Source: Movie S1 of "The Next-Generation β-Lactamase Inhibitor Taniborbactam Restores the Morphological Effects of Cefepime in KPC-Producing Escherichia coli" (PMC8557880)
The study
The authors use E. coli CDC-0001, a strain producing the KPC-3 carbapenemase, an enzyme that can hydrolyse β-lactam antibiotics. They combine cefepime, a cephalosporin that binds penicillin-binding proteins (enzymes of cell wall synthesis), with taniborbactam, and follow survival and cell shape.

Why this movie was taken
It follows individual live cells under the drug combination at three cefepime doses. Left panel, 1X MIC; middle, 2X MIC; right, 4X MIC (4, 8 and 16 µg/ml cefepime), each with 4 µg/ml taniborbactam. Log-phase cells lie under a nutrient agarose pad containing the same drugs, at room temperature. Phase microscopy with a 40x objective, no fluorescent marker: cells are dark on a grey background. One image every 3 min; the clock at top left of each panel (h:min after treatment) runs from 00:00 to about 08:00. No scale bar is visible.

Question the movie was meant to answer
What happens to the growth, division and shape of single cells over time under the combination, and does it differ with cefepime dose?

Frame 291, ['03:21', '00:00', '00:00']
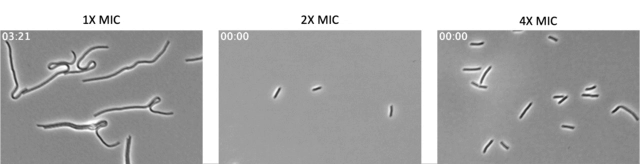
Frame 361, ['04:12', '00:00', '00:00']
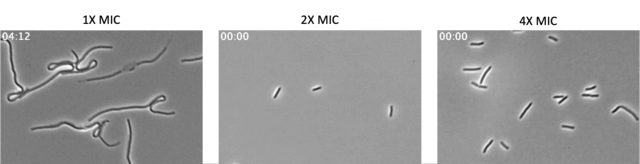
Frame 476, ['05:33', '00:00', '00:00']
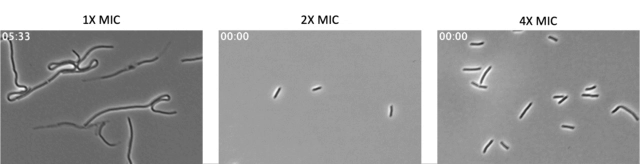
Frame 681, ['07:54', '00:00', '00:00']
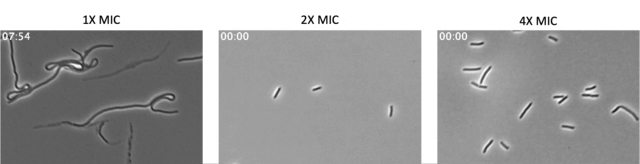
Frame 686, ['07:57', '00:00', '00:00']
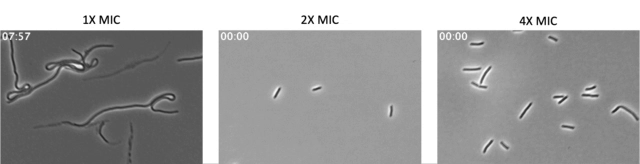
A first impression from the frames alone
A ruptured filament keeps dense contents for about four hours, refills its poles, then fades a second time. Seen: after rupture the arms stay fairly dark, with contents withdrawn from the poles and a pale disrupted zone at the break (04:51). By 05:33 a compact dark knot sits at that former break. By 06:15 the previously faint pole is dark again. The filament is still grey at 07:33 and a faint ghost at 07:54. One-step lysis should not produce refilling and a second abrupt loss. Inference: the inner membrane may have resealed on either side of the break, leaving plasmolysed compartments that later re-expanded and finally leaked. Alternatively a dead cytoplasmic gel swelled and was later digested. Death by wall rupture could therefore be separable in time from loss of cytoplasm and membrane barrier.

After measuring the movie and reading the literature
One burst bacterium fades in two stages
One antibiotic-treated E. coli filament tore open in its middle, yet its arms stayed optically dense for almost four hours, one emptied end darkened again within minutes, and only then did the whole cell fade; none of about ten other dying filaments examined in the same field clearly did this.

The cause is untested and the case is single: no membrane or permeability dye was used, and 0 of about 10 other dying filaments viewed in the same field clearly repeated the sequence. What follows is one cell.

A filament under cefepime plus taniborbactam bursts at a weak spot near its middle. In the two neighbours that I measured, contrast then halves at once and stays low: the lower filament fell from 1.05 to 0.55 of a live cell's contrast, the 2X filament from 43 to 20 grey levels in its upper arm.

The upper filament behaved differently. When it tore at 03:51-03:54 the middle became a pale pocket, but both arms stayed near the contrast of a live cell. They were not untouched: the upper-right arm fell from 1.35 to 0.99 and its halo dropped, then recovered. During the next hour contents drew back from both poles behind a sharp front while the remainder grew denser. At 05:12-05:15 the pocket filled; the lower-left arm thinned and the upper-right arm did not change. Around 05:48-05:54 the lower-left pole jumped from 0.32 to 0.73 and the last pale gap closed. The upper-right pole never refilled, so the plural in the first reader's title is wrong. At 07:42-07:45 the arms and knot dropped together to about 0.5. Live and dead neighbours did not fall then.

I favour sealed compartments that shrank and failed in steps, at about 50%. The late drop, rather than the rupture, brings the cell to the level of ordinary lysed neighbours, and one arm ignored step 3. Other measurements count against a tidy story. Integrated darkness fell by about a third during withdrawal and partly came back, so a fixed content moving within a shell is not shown. Filaments that had clearly lysed also condensed into dark segments, which a dead gel explains. Another lysed cell kept a dark curved arm to the end without a second loss.

Movie S5 contains the same cell, rotated, and shows the same order of events; it adds no second cell, and its clock differs by 6-15 min.

The paper prints this filament in Fig. 3B but stops at 03:45, before the rupture; its text covers bulges, lysis and voids, and the supplement adds only legends. The nearest paper opened, PMC8372035, treats lysis as the endpoint in the passages read. Left as new is the two-stage optical loss in one cell. Propidium iodide with cytoplasmic GFP would decide whether the arms were sealed.

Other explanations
1. Dead cytoplasmic gel that condenses, then swells and disperses (about 30%). For: lysed cells condense too (2X lower segment 24->33 grey levels over 2 h; beads in S5). Against: near-full arm contrast after rupture, and changes within one to two 3-min intervals. A gel could still fail abruptly, so it is not excluded.
2. Inner membrane lost at rupture, with outer membrane or sacculus holding viscous contents until 07:42 (about 15%). For: late filling and one global loss. Against: the sharp front that stayed off the pole for about 1.5 h, and one arm ignoring step 3.
3. Focus, contrast scaling or compression (<5%). Against: neighbours do not fall at step 5 and S5 shows the same order of events. S5 is a rendering of the same recording, so it does not exclude a fault in the original images.
4. A second overlying cell (<2%): none seen approaching in the frames viewed.

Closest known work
Nearest opened: PMC8372035 (passages), single-cell beta-lactam lysis in E. coli. Same: filament, bulge, lysis under a division-targeting beta-lactam. Differs: lysis is the endpoint in the passages read. What would be new is only the later part: dense arms for hours, one pole refilled, a second abrupt loss, in one cell. PMC8557880 (source, opened): same cell, before rupture only. Not opened, search abstract openings only: PMC11612287 (complement; outer and inner barrier damage separated in time), PMC8386018 (polar plasmolysis in E. coli mutants), PMC10333910 and PMC7082316 (filamentation and lysis timing). Six searches of openly licensed titles and abstracts cannot exclude a report in a movie or in a closed paper.

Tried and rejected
Focus or display scaling: not supported (live and dead neighbour controls). Refilling of both poles: rejected. S5 as an independent replicate: rejected, same cell; its clock differs from S1 by about 6-15 min (rupture by S5 frame 77, second loss by frame 152), so absolute times carry that uncertainty. Mass conservation as a proof of redistribution: withdrawn, because integrated darkness fell by about a third and partly returned. Automated S5 step census: unreliable; the first version returned nothing, later ones were dominated by the burnt-in clock, moving cells and shared-frame events. My first upper-right pole trace missed the pole; a check replaces it. The vertical-filament box in a check was misplaced and not used. The dead-neighbour box fell 21->14 near 04:24-04:30 when the adjoining filament lysed, so it is used as a control only for step 5. The loss ratios of ordinary lysis rest on 2 filaments.

